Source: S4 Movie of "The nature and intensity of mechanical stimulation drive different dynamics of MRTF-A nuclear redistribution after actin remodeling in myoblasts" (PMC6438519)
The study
The authors apply local force (magnetic tweezers) or global strain (a stretchable substrate) to C2C12 mouse myoblasts and follow the actin cytoskeleton and the location of MRTF-A, a cofactor of the transcription factor SRF that binds G-actin and shuttles between cytoplasm and nucleus.

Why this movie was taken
It is an example of live monitoring in a 10% stretching experiment. Cells sit on a fibronectin-coated PDMS disk whose area is increased by 10% in under 5 s and then held constant. Green is MRTF-A-GFP; magenta is mCherry-actin (co-transfected, adding to the cell's actin); blue is DAPI (DNA). Cells may express the two constructs at different levels. Single merged panel, 20x air objective, spinning disk confocal set-up. Seven frames; printed clock runs from 1 to 70 min, presumably counted from the stretch. Scale bar 20 µm.

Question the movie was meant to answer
In stretched cells also expressing mCherry-actin, where is MRTF-A-GFP over time, and which cells can be followed throughout for analysis?

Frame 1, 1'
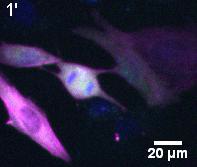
These C2C12 myoblasts couple their actin state to gene expression through MRTF-A. G-actin binds MRTF-A's RPEL motifs, which masks its import signal and promotes its export. When actin polymerises and the G-actin pool falls, MRTF-A is freed, accumulates in the nucleus and activates SRF target genes, including actin itself. The held 10% stretch tests whether strain shifts this balance. Co-expressed mCherry-actin may bias it by enlarging the pool available to hold MRTF-A in the cytoplasm.

About a minute in, the spindle-shaped cell richest in mCherry-actin has a nucleus darker than its surrounding cytoplasm, consistent with MRTF-A being mostly cytoplasmic, although strong actin signal makes the GFP hard to judge in the merge. Its paler elongated neighbour shows no clear nuclear enrichment. The broad cells on the far side express weakly, one with a faint MRTF-A hint around its nucleus, and several nuclei belong to cells with little or no construct.

The cell between them is dividing: two compact, parallel chromatin plates about 15 µm apart indicate anaphase, with no obvious furrow yet. Thin processes still tether it. Without an intact interphase nucleus, its MRTF-A location cannot report import, so it is probably a poor cell for analysis.

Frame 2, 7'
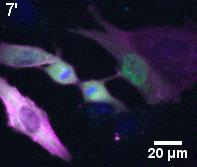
MRTF-A has become clearly nuclear in one of the weakly expressing cells across from the dividing pair. Its GFP now fills an oval nucleus to about twice the cytoplasmic level, up from a faint excess of about 1.4-fold at 1', and is strongest on the side facing the dividing pair, with darker patches that are probably nucleoli. Import within minutes fits a fall in G-actin as stretch drives polymerisation, freeing MRTF-A's import signal. Sharper focus may add a little, but mCherry-actin in the same cell barely changed while nuclear GFP nearly doubled. No unstretched period is shown, so the cause remains inferred. The actin-rich spindle cell keeps a nucleus darker than its cytoplasm, whereas its paler neighbour's nucleus is about as bright as its cytoplasm. The spindle cell's greater mCherry-actin may supply enough G-actin to retain MRTF-A, though this is only a correlation.

The mitotic cell has cleaved, presumably by actomyosin ring constriction, into two daughters joined by a thin bridge. Their chromatin masses, now about 22 µm apart, remain compact, with MRTF-A-GFP in the surrounding cytoplasm. This looks like telophase, so their MRTF-A distribution still cannot be read as a stretch response.

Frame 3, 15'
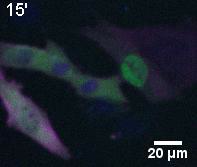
MRTF-A keeps concentrating in the nucleus of the weakly expressing cell, now about four times its faint cytoplasm, in an oval with small dark, nucleolus-like gaps and a brighter side facing the daughters. Focus alone is a poor explanation for this, so import probably still exceeds export under held strain.

The actin-rich spindle cell has shifted too. Its nucleus was darker than its cytoplasm at 7', but GFP is now about equal across both, with small dark spots that may be nucleoli. Abundant mCherry-actin therefore did not block entry as I suggested, though it may have delayed it. The mCherry signal dims in every cell and debris blurs with it, so a focus change is likelier than actin loss, and blurred cytoplasm could mimic part of this equalisation.

The paler neighbour seems to go the other way: its nucleus, about as bright as its cytoplasm at 7', now stands out darker, at roughly 0.6 of it. MRTF-A has probably shifted out of the nucleus, although a different optical plane through a thick cell could contribute. The daughters are flattening and respreading against their neighbours. Their chromatin is rounder and dimmer, consistent with decondensation and nuclear reassembly, and both nuclei exclude MRTF-A. Thus the same strain accompanies different movements in different cells.

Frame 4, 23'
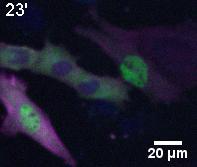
MRTF-A has now moved into the nucleus of the actin-rich spindle cell, which has gone from roughly even at 15' to a nucleus more than twice as bright as the cytoplasm around it, with dark, nucleolus-like gaps. GFP summed over the whole cell has hardly changed, and the cytoplasm has lost GFP relative to mCherry-actin, so this looks like redistribution of existing MRTF-A, although sharper focus may add contrast. Import seems to have overtaken export, as expected if polymerisation has drawn down G-actin. The switch comes later than in the weakly expressing cell, whose nucleus stays filled. A larger actin pool could explain the delay, but one cell cannot show it. mCherry is still less than half as bright as at 7' in the spindle cell, so its level cannot be read as actin content. This cell also spreads a thin, fan-shaped protrusion from one side, so its edge is being remodelled as MRTF-A enters the nucleus.

The daughters' nuclei have become rounder and slightly longer, from about 12 to 14 µm, consistent with chromatin decondensation and nuclear expansion after mitosis. They still exclude MRTF-A, as does the paler neighbour's nucleus, so the same strain has not moved it into the nucleus in every cell.

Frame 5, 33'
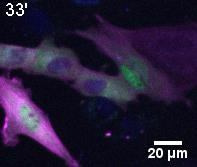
MRTF-A is still enriched in both responding nuclei at 33', but less strongly. In the actin-rich spindle cell, GFP still marks the nucleus and its nucleolus-like gaps, though the nucleus is now about 1.9 times its surroundings, down from 2.4. Some MRTF-A may be leaving as G-actin recovers. mCherry-actin has brightened in every cell and cell margins look sharper, so a change of focal plane could contribute, and the brighter mCherry does not demonstrate new polymerisation. The daughters' nuclear exclusion is no weaker, however, which makes a general loss of contrast less likely.

In the weakly expressing cell, the nucleus keeps an oval outline and the brighter side it already had. That side stays bright while the far half fades, though it remains about twice the cytoplasm, and cytoplasmic GFP has risen. Partial export is possible, but the lopsided fading may partly reflect nuclear shape or the plane of section.

The spindle cell's side fan has spread further and gained an mCherry-actin-rich rim, a local actin accumulation that the general brightening does not explain. The daughters are moving apart: their nuclei, still excluding MRTF-A, are now about 29 µm apart, up from 24, with a narrower waist between. Interphase-like nuclei alone have thus not brought MRTF-A in. The paler neighbour's nucleus also remains darker than its cytoplasm.

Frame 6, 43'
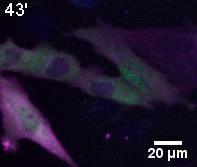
MRTF-A now seems to be leaving the nuclei of both responding cells, so the response to held strain looks transient. In the actin-rich spindle cell, GFP is barely stronger in the nucleus than around it. In the weakly expressing cell, the nucleus is mottled and dimmer and its bright side is fading, but it still holds nearly twice the cytoplasmic level, down from about threefold at 33'. That cell's cytoplasm has meanwhile gained GFP compared with the non-responding daughters' cytoplasm, which supports redistribution rather than simple fading.

A recovering G-actin pool, rebinding MRTF-A and promoting export, would explain both. The mCherry dimming in every cell again suggests a focus change, which could exaggerate the effect, and GFP rises relative to mCherry in the daughters too, so that ratio is no evidence of export here. Still, the daughters' nuclei keep crisp MRTF-A exclusion, so blur alone is unlikely.

The spindle cell's side fan has shrunk to a compact actin-rich knob, probably by retraction. The daughters keep separating, their nuclei now about 33 µm apart, and the paler neighbour still excludes MRTF-A.

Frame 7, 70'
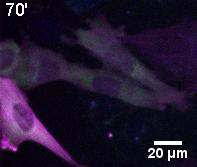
MRTF-A has returned to the cytoplasm in both responding cells, so nuclear accumulation under the held strain was transient. The actin-rich spindle cell's nucleus is now sharply outlined and darker than the GFP-containing cytoplasm around it, as in the first minutes. This reversal makes net export far more convincing than at 43'. GFP looks dimmer in most cells, but bleaching alone would not invert the nucleus-to-cytoplasm contrast.

The weakly expressing cell has lost its GFP-filled nucleus; MRTF-A now spreads through its cytoplasm, with a brighter patch probably beside the nucleus, whose outline is hard to see. Recovered G-actin could retain MRTF-A again, though G-actin is not measured, and the 27-minute gap hides when export finished.

That cell's broad end now has short, actin-containing projections, suggesting active protrusion. The daughters' nuclei, about 44 µm apart, still exclude MRTF-A, as does the paler neighbour's, now at the field's edge. The spindle cell's actin-rich knob has broadened into several lobes, so simple retraction at 43' looks doubtful.

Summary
C2C12 cells link actin state to transcription through MRTF-A. G-actin binding holds MRTF-A in the cytoplasm; when polymerisation depletes G-actin, MRTF-A accumulates in the nucleus and, in established work, activates SRF targets (PMC4963197). Here the stretch was held, yet nuclear accumulation was transient in the two cells that responded. The weakly expressing cell had a faint nuclear excess at 1', a GFP-filled nucleus from 7' to 23' (about two, four, then five times its cytoplasm), a falling and lopsided signal at 33' and 43', still nearly twofold, and mainly cytoplasmic MRTF-A at 70'. The actin-rich spindle cell excluded MRTF-A at 1' and 7', evened out at 15', became nuclear at 23' (about 2.4-fold), faded through 33' and 43', and excluded it again at 70'. A paler interphase neighbour seemed to go the other way, from a roughly even nucleus at 1' and 7' to exclusion from 15' onward. Falling then recovering G-actin would explain the two responders, but G-actin was not measured. Meanwhile a cell in anaphase at 1' cleaved by 7'. Its daughters respread, their nuclei enlarged and separated to about 43 µm, and they kept excluding MRTF-A.

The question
The movie answers this partly. MRTF-A's location is clear at several times: nuclear in the weakly expressing cell at 7', 15' and 23', and in the spindle cell at 23'; excluded from the spindle nucleus at 1', 7' and 70'. Focus shifts make 15', 33' and 43' less exact, but the daughters' steady nuclear exclusion from 15' to 43' argues against blur as the main cause of the fall. The spindle cell is the best one to follow, since its nucleus stays in view. The weakly expressing cell is usable, but its nucleus is hard to outline at 70'. The daughters can be tracked but began in mitosis, so should be analysed separately or excluded. The paler neighbour's nucleus reaches the field's edge at 70'; the very faint broad cell cannot be scored. Without unstretched cells or frames, stretch cannot be shown to be the cause.

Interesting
1. The two responders were out of step: one was nuclear by 7', the other only at 23'. A larger actin pool might buffer the G-actin drop and delay import. The timing difference is clear, the cause weakly supported. In a companion 10% stretch movie, a cell imaged with SiR-actin instead of mCherry-actin gained nuclear MRTF-A only after about an hour, so delay does not require added actin. Test by plotting import time against mCherry-actin level in many cells, including a non-polymerisable actin mutant.

2. Both daughters kept excluding MRTF-A after their nuclei looked interphase-like. Mitotic exit may release G-actin or leave import unresponsive. Exclusion is well supported; a cell-cycle cause is doubtful, because the interphase neighbour also came to exclude it. Test by stretching cells at known times after division, with leptomycin B to reveal hidden import and export.

3. The spindle cell spread a side fan at 23', which had an actin-rich rim at 33', shrank to a knob by 43' and was lobed at 70'. The fan thus grew around the nuclear peak and shrank as MRTF-A left, which might mean that local actin assembly and disassembly shift the G-actin pool. The shapes are clear, the link speculative. Test with an F-actin probe in stretched and unstretched cells, with local Arp2/3 inhibition.

4. Exit from the nucleus may not be final. In a companion 30% stretch movie, MRTF-A was nuclear at 11', cytoplasmic by 40', and even or weakly nuclear again near 96' to 114'. Recording these 10% cells beyond 70', beside unstretched cells, would show whether it cycles.

